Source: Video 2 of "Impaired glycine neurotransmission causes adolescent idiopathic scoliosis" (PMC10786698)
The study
The authors look for gene variants in people with adolescent idiopathic scoliosis and test one candidate gene, SLC6A9, in cells and in zebrafish. The gene encodes GLYT1, a transporter that clears the neurotransmitter glycine from synapses. They made a zebrafish line with a 22 bp deletion in slc6a9 that produces a C-terminally truncated protein, and examine its body shape, swimming and spinal neural activity.

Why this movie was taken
It is part of the basic description of the mutant line. It shows slc6a9 mutant larva #1 at 7 days post fertilization; companion movies show a wild-type larva and a second mutant. The caption does not say whether this larva is heterozygous or homozygous. One panel, transmitted light, no fluorescent marker: a single larva in a round container seen through the microscope. No clock or scale bar is visible in the first and last frames, and the frame interval and scale are not stated.

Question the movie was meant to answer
What are the body shape, posture and movement of an slc6a9 mutant larva at 7 days?

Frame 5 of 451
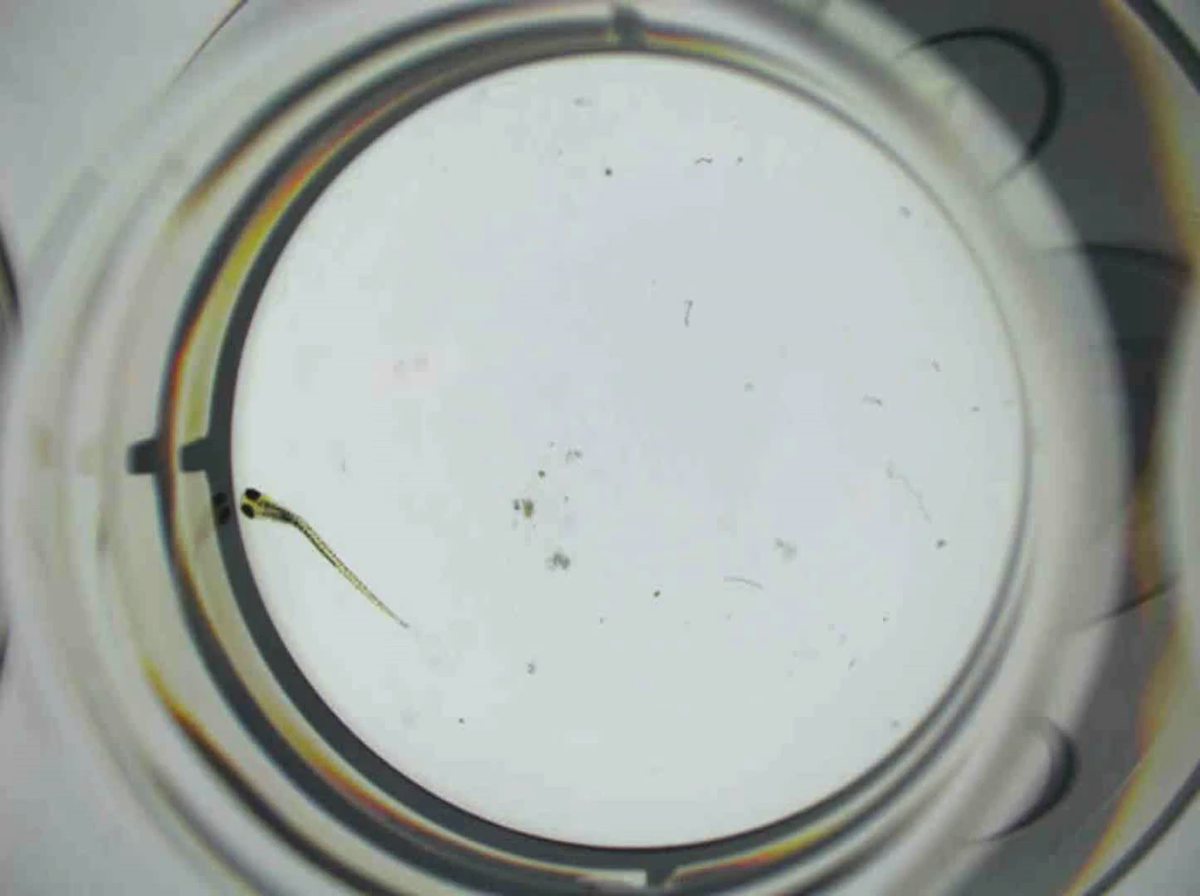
A 7-day zebrafish larva swims by bending its trunk and tail from side to side, with segmental muscle driven by spinal motor neurons. In zebrafish generally, excitatory interneurons drive each side while commissural glycinergic neurons silence the opposite side, so that left and right alternate. GLYT1, mainly on glia, takes glycine back up and so limits how long and how strongly that inhibition acts. A truncated transporter could leave excess glycine: earlier work on slc6a9 ("shocked") mutants found weakened swimming in young larvae, with later recovery. Here the question is whether altered inhibition shows up as abnormal posture, body shape or movement; the larva's genotype dose is not given.

The larva rests or swims with its head almost against the wall, and both pigmented eyes are visible at once, so we are looking along its dorsoventral axis and it is probably upright rather than lying on its side. Its trunk bends sideways just behind the head, while the tail behind runs nearly straight and tapers normally, without gross shortening or coiling. That bend could be a fixed curvature, a one-sided muscle contraction held as posture, or a passing turn. One frame cannot separate these; a fixed curve should persist when the larva moves.

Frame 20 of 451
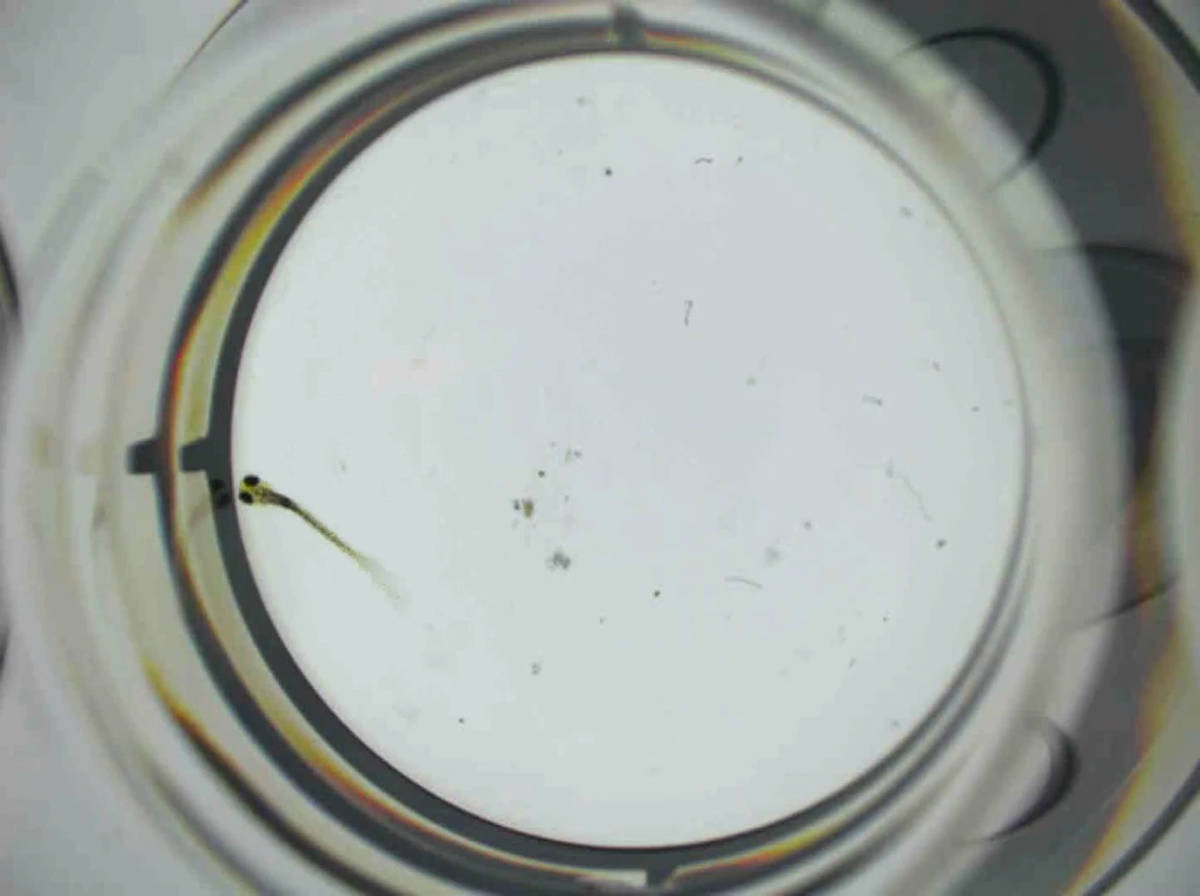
The larva makes two very brief tail beats, so its spinal motor circuit can still drive the axial muscle. The bend behind the head begins to ease before any beat is visible. The caudal tail then smears for a single frame, is sharp for the next four and smears again, while the head and front trunk stay crisp. The fast motion is therefore concentrated in the tail, resembling the low-amplitude slow swims of wild-type larvae, where bending is mostly caudal. A whole short bout may fit within one frame, so these are probably two bouts with a rest between them, though a pause within one bout is possible. Left-right alternation is not resolved, so these beats cannot show whether glycinergic crossed inhibition is normal.

The larva slides only about 6% of its body length along the wall, probably because its snout is against it, so this is not evidence of weak thrust. The bend eases only from about 23° to 18°. It is therefore partly adjustable posture, but most of it persists, and a mild structural component is still possible.

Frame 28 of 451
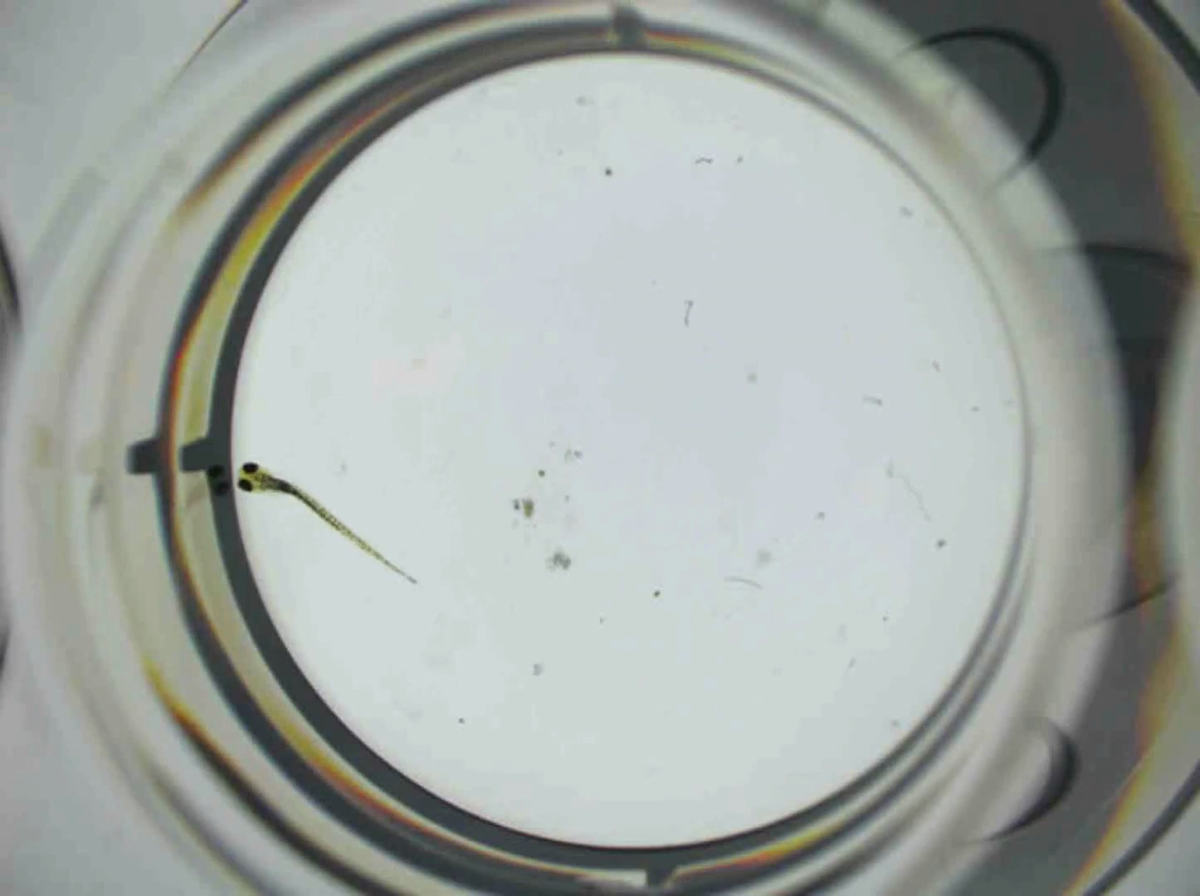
The larva's tail-beating bout ends, and the animal settles back into a held posture. The caudal tail, still sweeping too fast to resolve at the start, is sharp and straight almost at once and stays so, so rhythmic motor drive to the axial muscle has probably stopped. Larval zebrafish normally swim in short bouts separated by rests, and this mutant shows that on-off pattern here. The clean stop does not show whether excess glycine helped end the bout.

Once the tail is still, the angle behind the head grows again, more slowly than the beating, as the head shifts slightly along the wall and the trunk takes a gentle curve into a straight tail. The bend thus eases during swimming and returns at rest. That fits a resting bias in muscle tone, slight turning against the wall, or a mild flexible curvature, so the earlier relaxation did not rule out a structural contribution. A rest away from the wall would help separate these.

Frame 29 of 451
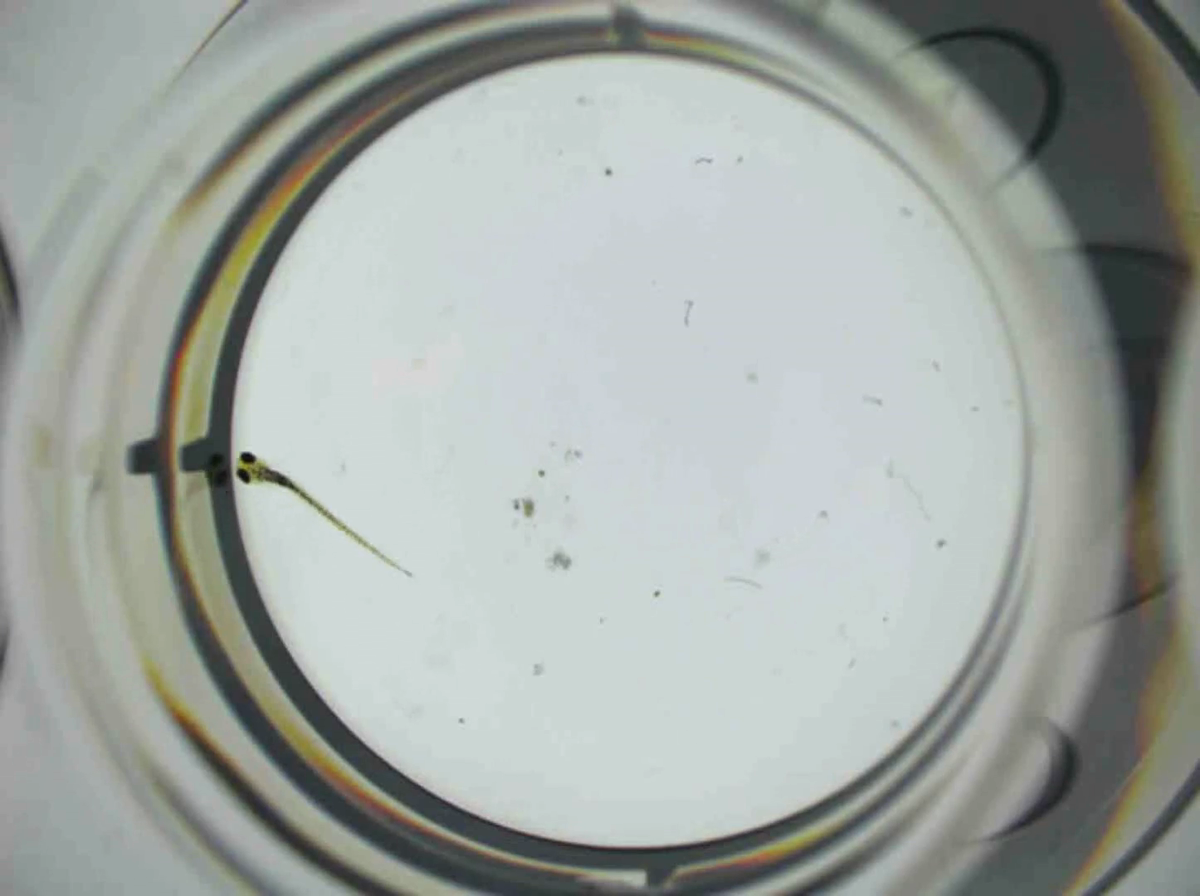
The larva makes a small, quick forward shift, and its front trunk unbends slightly. Within a single frame step its head and tail tip both move along the wall, the head by about 5% of body length, and the curve behind the head eases from about 22° to 18°. The tail stays nearly straight and sharp. The head moved just as far in the step straight after the last visible tail beat, and each visible beat so far has filled only one frame. A brief, unseen tail beat between exposures is therefore the likeliest cause, although a pectoral fin stroke or a push from the wall could also contribute.

If so, the curve again eases when the axial muscle is active, which fits posture set partly by muscle tone. Most of the angle remains, so a mild structural component is still possible. Nothing here tests left-right alternation or glycine signalling directly.

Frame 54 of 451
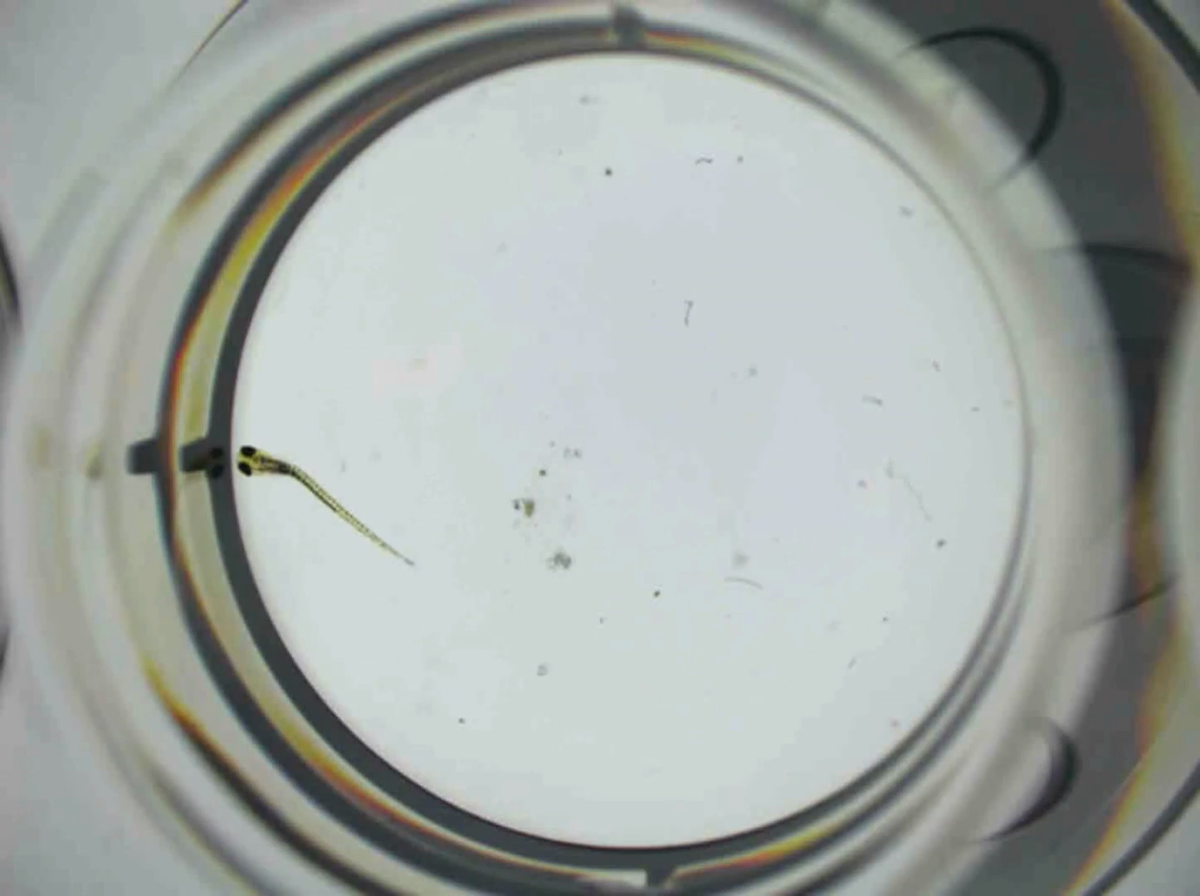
The larva settles back into its resting bend without a visible tail beat. About half of the deepening comes in the first frame step, and the rest follows gradually as the head turns more squarely to the wall, until the angle behind it reaches about 27°. The tail stays sharp and keeps almost the same direction, so it is mainly the head that turns, helped by two small slides along the wall. The pose then holds. Such a course fits low, uneven axial muscle tone, or passive elastic return with the snout against the wall; pectoral fin strokes too small to resolve could also turn the head.

The trunk also comes to look broader, with its pigment in more distinct lengthwise rows, so the larva has probably rolled a little about its long axis. If so, the apparent bend may include some dorsoventral curvature, which the earlier notes treated as purely sideways. The bend's return to the same side strengthens the case for a bias or mild flexible curvature, but the wall remains a confound, and nothing here isolates altered glycine clearance.

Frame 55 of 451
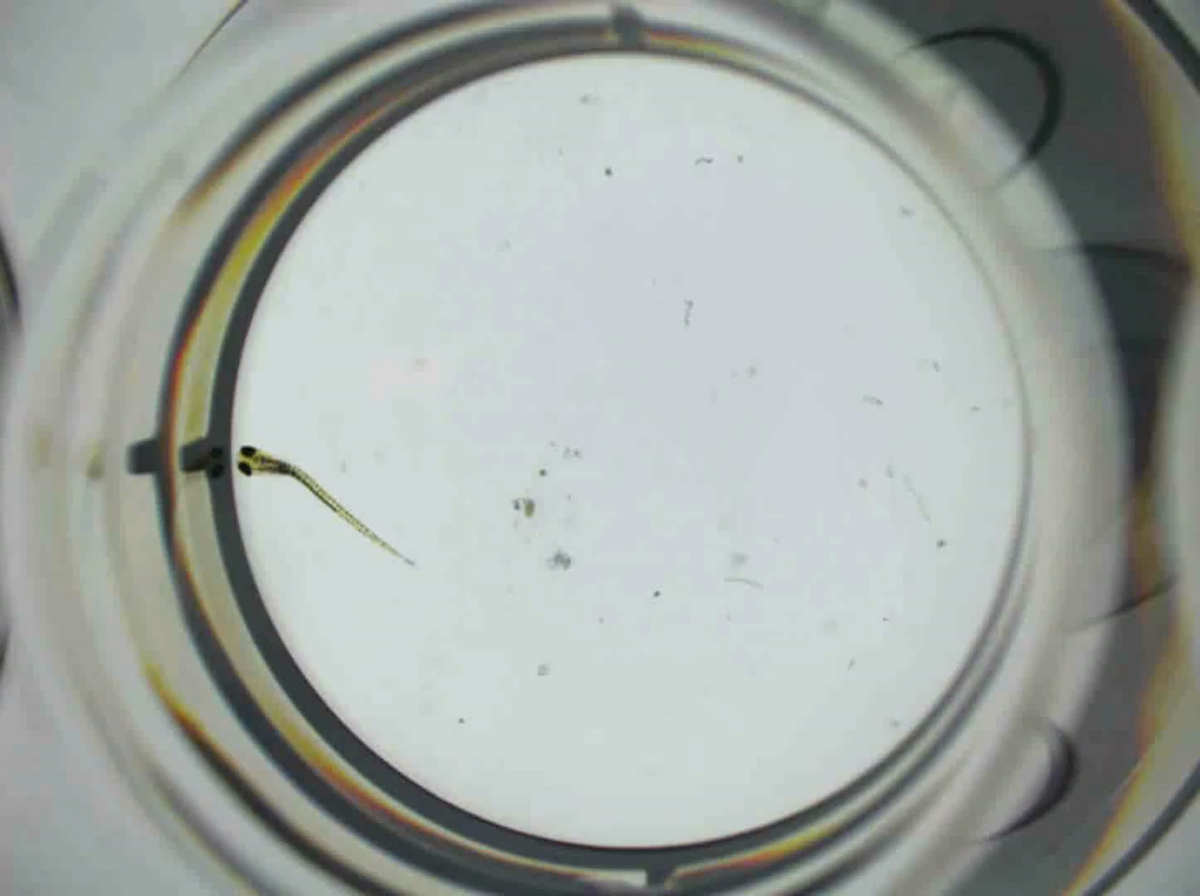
The larva holds its resting bend without visible change: the head stays square to the wall, the angle behind it is the same, and the tail remains sharp and nearly straight. There is therefore no sign of tail beating in this step, and the spinal circuit is probably between bouts. One frame step is too brief to show whether the pose is held by steady, uneven muscle tone, passive body stiffness or contact with the wall. Nor can stillness be read as excess glycinergic inhibition, because wild-type larvae also rest between bouts.

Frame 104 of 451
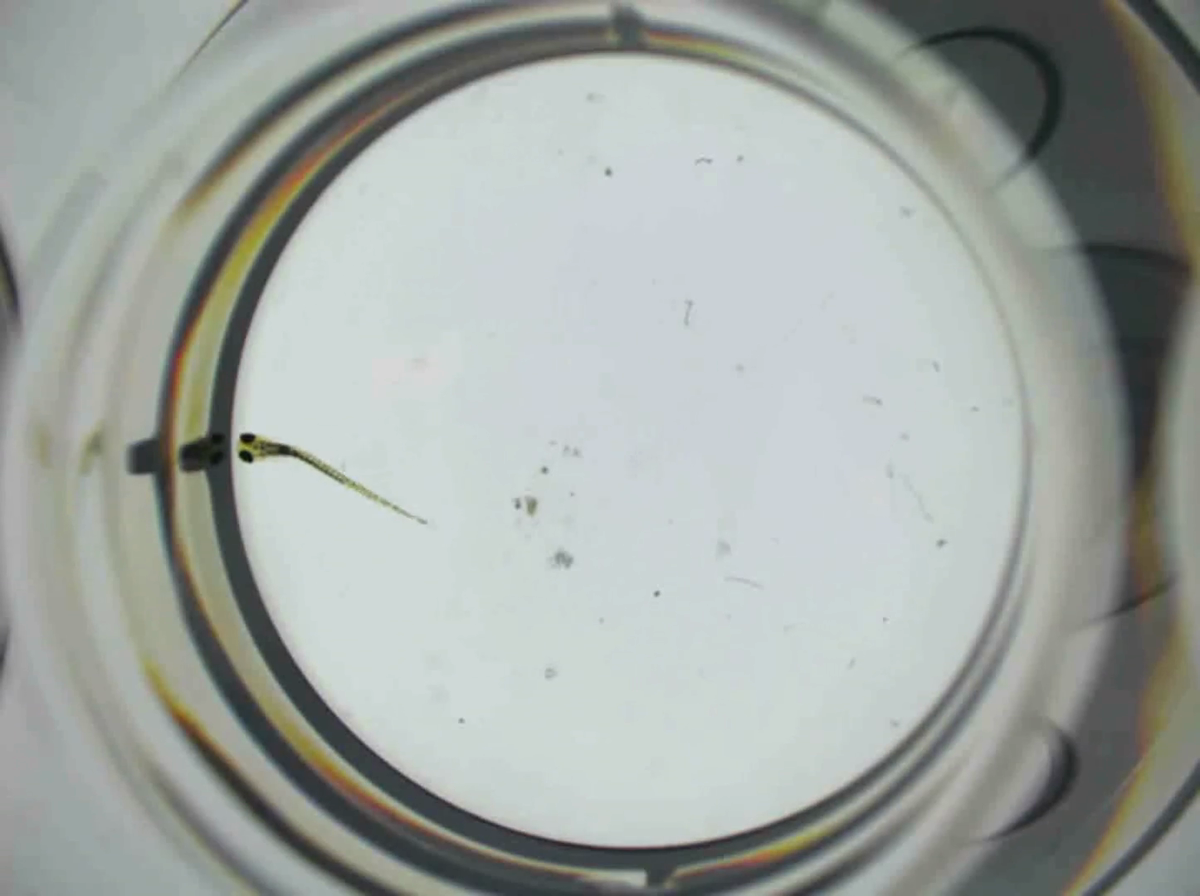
The larva holds its bend for about three quarters of this interval and then beats its tail in two brief bouts that turn it. In each, the caudal tail smears for a single frame while the head and front trunk stay crisp. The first beat swings the trunk and tail by roughly 6° at once and slides the head along the wall. The second is fainter and is followed by a smaller shift, and another quick swing without visible blur comes soon after. The spinal circuit has therefore gone from a long rest to a cluster of short, caudal beats, as at the start of the movie.

By the end the head and tail have both turned the same way, by about 8° and 10°, so this is mainly a pivot of the whole body about the snout. The bend eases for a few frames after the first beat but ends only about 2° shallower than it began. Its persistence while the body turns fits uneven axial muscle tone or a mild flexible curvature. The order of left and right strokes is blurred, so glycinergic alternation remains unresolved.

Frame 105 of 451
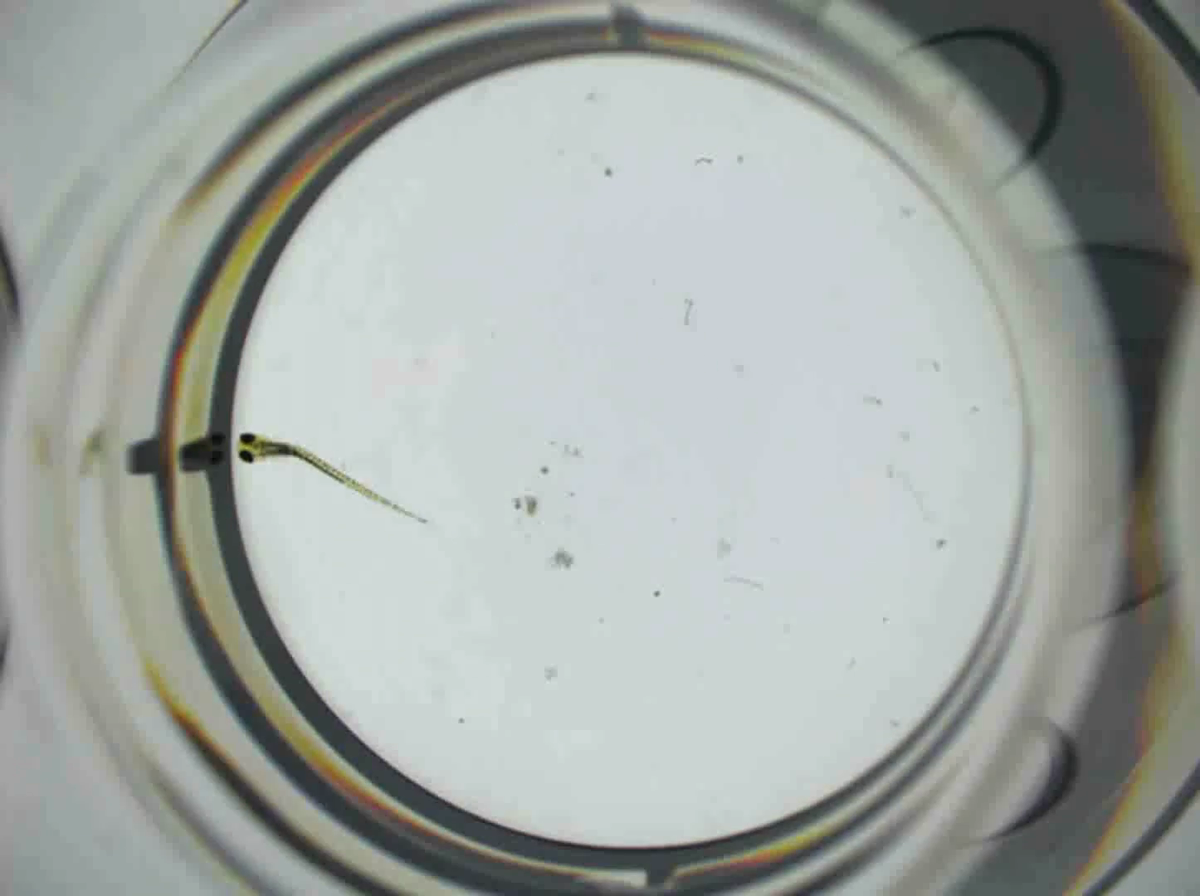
The larva holds its pose without visible change. The head stays square to the wall, the angle behind it persists at close to its resting depth, and the tail remains sharp and nearly straight, so the axial muscle shows no sign of rhythmic drive in this step. The turning that followed the last beats has paused. Neither the head nor the tail rebounds, so the body keeps the heading it was given, though a single step is weak evidence.

The trunk pigment looks softer, but the background softens with it, so this is image compression rather than another roll. The remaining angle could come from uneven muscle tone, mild flexible curvature or contact with the wall. This brief stillness says nothing specific about glycine clearance.

